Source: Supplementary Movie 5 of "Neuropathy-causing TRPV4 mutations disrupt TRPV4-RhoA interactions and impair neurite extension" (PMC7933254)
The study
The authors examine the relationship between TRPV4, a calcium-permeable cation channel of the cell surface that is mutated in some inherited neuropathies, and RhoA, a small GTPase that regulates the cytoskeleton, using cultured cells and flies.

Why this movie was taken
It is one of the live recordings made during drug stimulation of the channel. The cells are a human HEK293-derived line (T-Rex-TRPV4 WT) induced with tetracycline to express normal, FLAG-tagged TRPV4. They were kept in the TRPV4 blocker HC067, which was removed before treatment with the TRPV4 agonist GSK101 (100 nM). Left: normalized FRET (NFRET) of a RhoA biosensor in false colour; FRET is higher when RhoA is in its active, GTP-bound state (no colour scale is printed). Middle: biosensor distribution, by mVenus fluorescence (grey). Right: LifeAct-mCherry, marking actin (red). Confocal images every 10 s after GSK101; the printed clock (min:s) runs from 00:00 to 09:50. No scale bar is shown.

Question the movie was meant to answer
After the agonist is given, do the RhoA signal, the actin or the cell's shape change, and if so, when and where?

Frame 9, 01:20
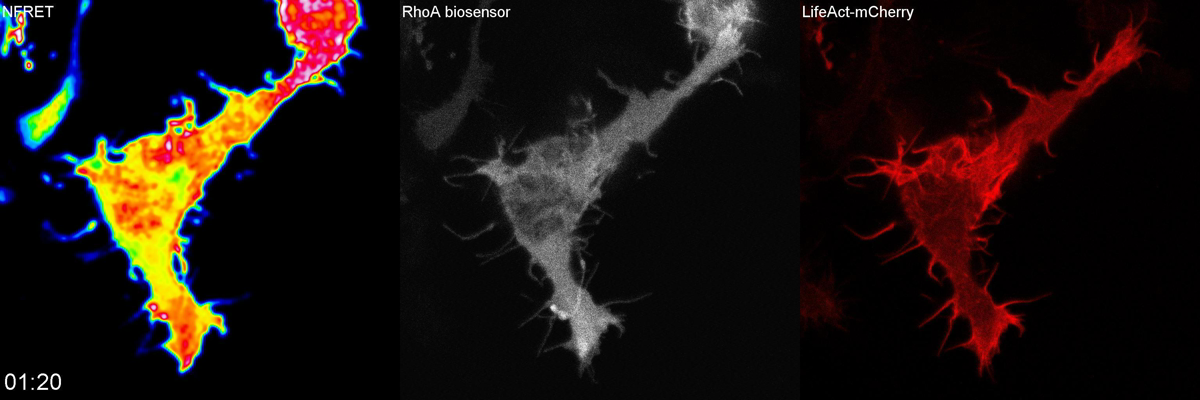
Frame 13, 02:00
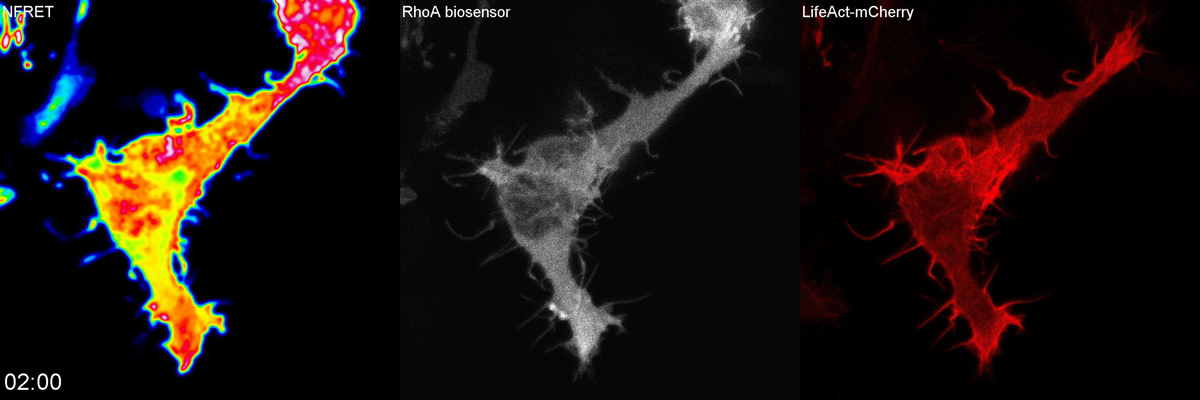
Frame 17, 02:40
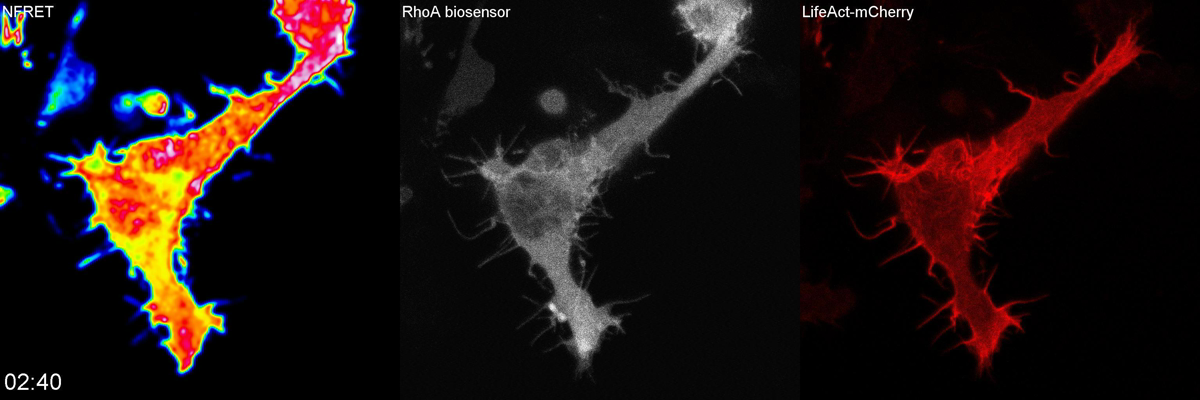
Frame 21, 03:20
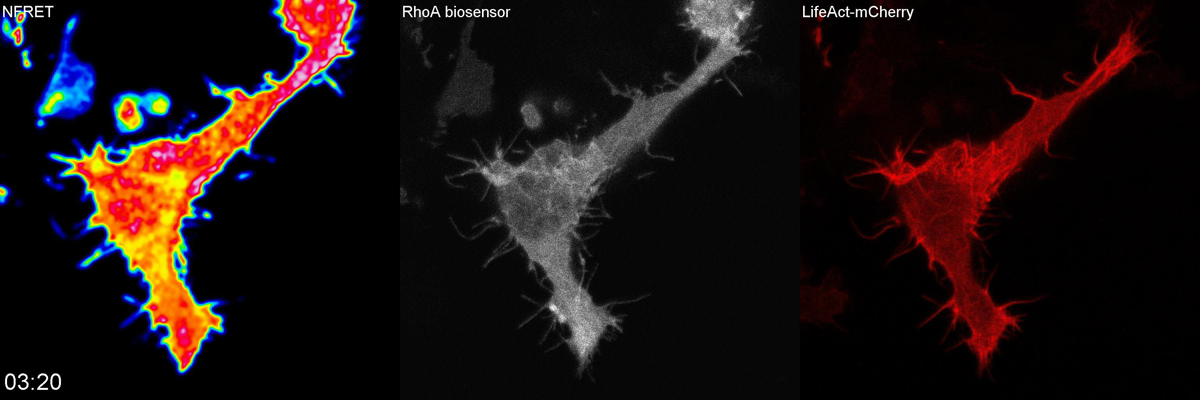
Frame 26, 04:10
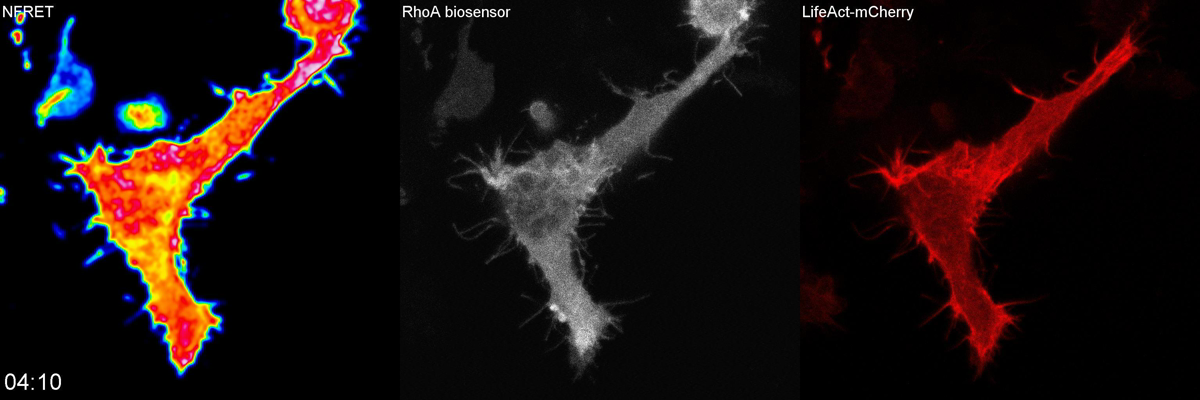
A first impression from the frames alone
Several separate structures swell together around the time RhoA begins to rise. Frames: between about 01:20 and 03:00 a rounded lobe appears beside the main cell, a lobe grows and then shrinks at the field margin, high-NFRET objects in the far corner enlarge and then shrink, and the dim neighbour spreads a faint sheet. Inference: a shared early blebbing or spreading response to agonist, perhaps calcium- or volume-driven, could precede or accompany RhoA activation. A focus shift is a strong alternative because it could reveal elevated lobes everywhere at once and alter NFRET slightly.

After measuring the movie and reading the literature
Neighbouring cells bulge together as RhoA switches on
In one movie, about two minutes after the TRPV4 channel is opened, three structures in two or three neighbouring cells push out smooth bulges within about 20 seconds, around when RhoA activity starts to rise in another cell; the cause is untested.

Opening TRPV4 lets calcium in, activates RhoA and makes these cells contract. The first reader saw several separate structures swell as RhoA began to rise, and suspected a shared early response or a focus shift. The controls that would decide the cause (vehicle, blocker, z-stack, calcium in the same cells) do not exist, so only the events themselves can be tested.

In raw fluorescence, three structures bulge within about 20 s. At frames 11-12 (01:40-01:50) a rounded lobe appears at the left margin. At frame 12 a lower-left structure, not on the reader's list, loses its spiky outline and forms a LifeAct-rimmed lobe; it may belong to the same cell as the margin lobe. At frame 13 the dim neighbour pushes out a smooth side lobe while its lower tip withdraws. Its area falls before it grows, so this is retraction with bulging, not simple swelling. The sphere by the main cell comes later, at frame 16. The corner particles do not swell; another object passes the image edge.

The reader's earlier times come from NFRET, which is smoothed in time: the sphere shows there about 50 s before it exists in mVenus. Allowing for this, main-cell RhoA starts at about frames 11-14. The bulges accompany that rise; precedence cannot be claimed, and RhoA onset was measurable in none of the three bulging structures. The dim cell's displayed NFRET even falls.

Focus is a partial rival. Right-hand filopodia do not broaden, and the same measurement detects a mild synthetic blur. However, left-hand widths change and a dot blurs between frames 14 and 17, when the sphere appears. The sphere may be a focus effect; the earlier tip withdrawal and filopodial loss are not easily explained so.

The best reading is agonist-evoked blebbing and retraction (about 60%), with calcium and RhoA as inferred drivers. The paper's calcium timing and 30-60 s calcium-to-RhoA delay fit. Repetition is weak: one of four movies has similar blebs, after contraction; Movies 1-3 show none in sampled frames.

The paper reports retraction and rounding; Supplementary Figure 5f shows the sphere without comment. ROCK-dependent blebbing of HEK293 cells after receptor stimulation is known, as is rapid TRPV4-evoked retraction. What remains new is the channel and the near-simultaneous timing in one field: a modest new case of a known kind. Practically, NFRET onsets here should not be read frame by frame.

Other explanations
1. Focus shift revealing existing lobes (20% as the whole cause; quite plausible for the sphere). For: the sphere appears near full size in one 10 s interval; left-hand filopodial width falls from about 4.5 to 3.4 px between frames 14 and 17; a small dot near the corner is sharp at frame 15 and blurred at 17; haze from an out-of-focus cell fades over frames 11-16; LifeAct sharpness falls from 0.27 to 0.21. Against for the earlier 3 structures: right-hand mVenus filopodial width stays about 3.8-4.1 px over frames 8-20, while a synthetic blur of 0.7 px raises it from 4.1 to 4.5; mVenus sharpness is flat; focus alone does not withdraw a tip or shorten filopodia in sequence.
2. NFRET smoothing: established for the apparent early onsets, but it cannot create the raw bulges.
3. Osmotic or cation-driven swelling without contraction (10%). Against: the dim cell's area first falls and its tip retracts. Untested: volume, inhibitors.
4. Chance, spontaneous blebbing or a response to handling/washout (10%). For: no vehicle control; rounded edges from frame 1 in Movies 2 and 3.

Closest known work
Nearest opened: PMC3443220 (opened, passages): substance P causes blebbing in HEK293-NK1R cells, and the ROCK inhibitor Y27632 inhibits it. Same: agonist-evoked blebbing in a HEK293 line. Differs: a Gq-coupled receptor; microparticle release did not need calcium.
PMC2906515 (opened, passages): TRPV4 agonist 4aPDD causes fast growth-cone retraction, lamellipodia-to-filopodia change, and varicosities formed simultaneously at minute 5. Same: TRPV4 agonist, rapid shape change. Differs: neuron-derived cells, filopodia lengthen rather than shorten, no match on bleb in the passages.
PMC7933254 (source, opened): same cells and agonist; retraction reported, lobes not.
Abstract openings only: PMC3179504 (Rho/ROCK blebbing in U373MG), PMC7817837 (calcium in expanding blebs), PMC11974816 (TRPV4 calcium and lamellipodia), PMC7683721 (TRPV4-RhoA/ROCK1 in endometrial cancer).
Left as new: only the channel (TRPV4) and the near-simultaneous timing, in one field.

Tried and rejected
Timing from NFRET outlines: rejected, smoothing advances onsets by up to about 50 s. A 9-frame box average as kernel: does not fit; Gaussian is closer, though its negative lobe is deeper in simulation than in the data. Field-wide defocus: not supported by right-hand filopodial width, with a synthetic-blur control run on one frame only; a local or small change near frames 15-17 is not excluded. LifeAct sharpness: falls 0.27 to 0.21, either actin or focus, not decisive. Corner swelling: rejected. Sphere ownership: unresolved; mVenus/LifeAct ratio 2.7 against 1.0 (main) and 1.4 (dim).

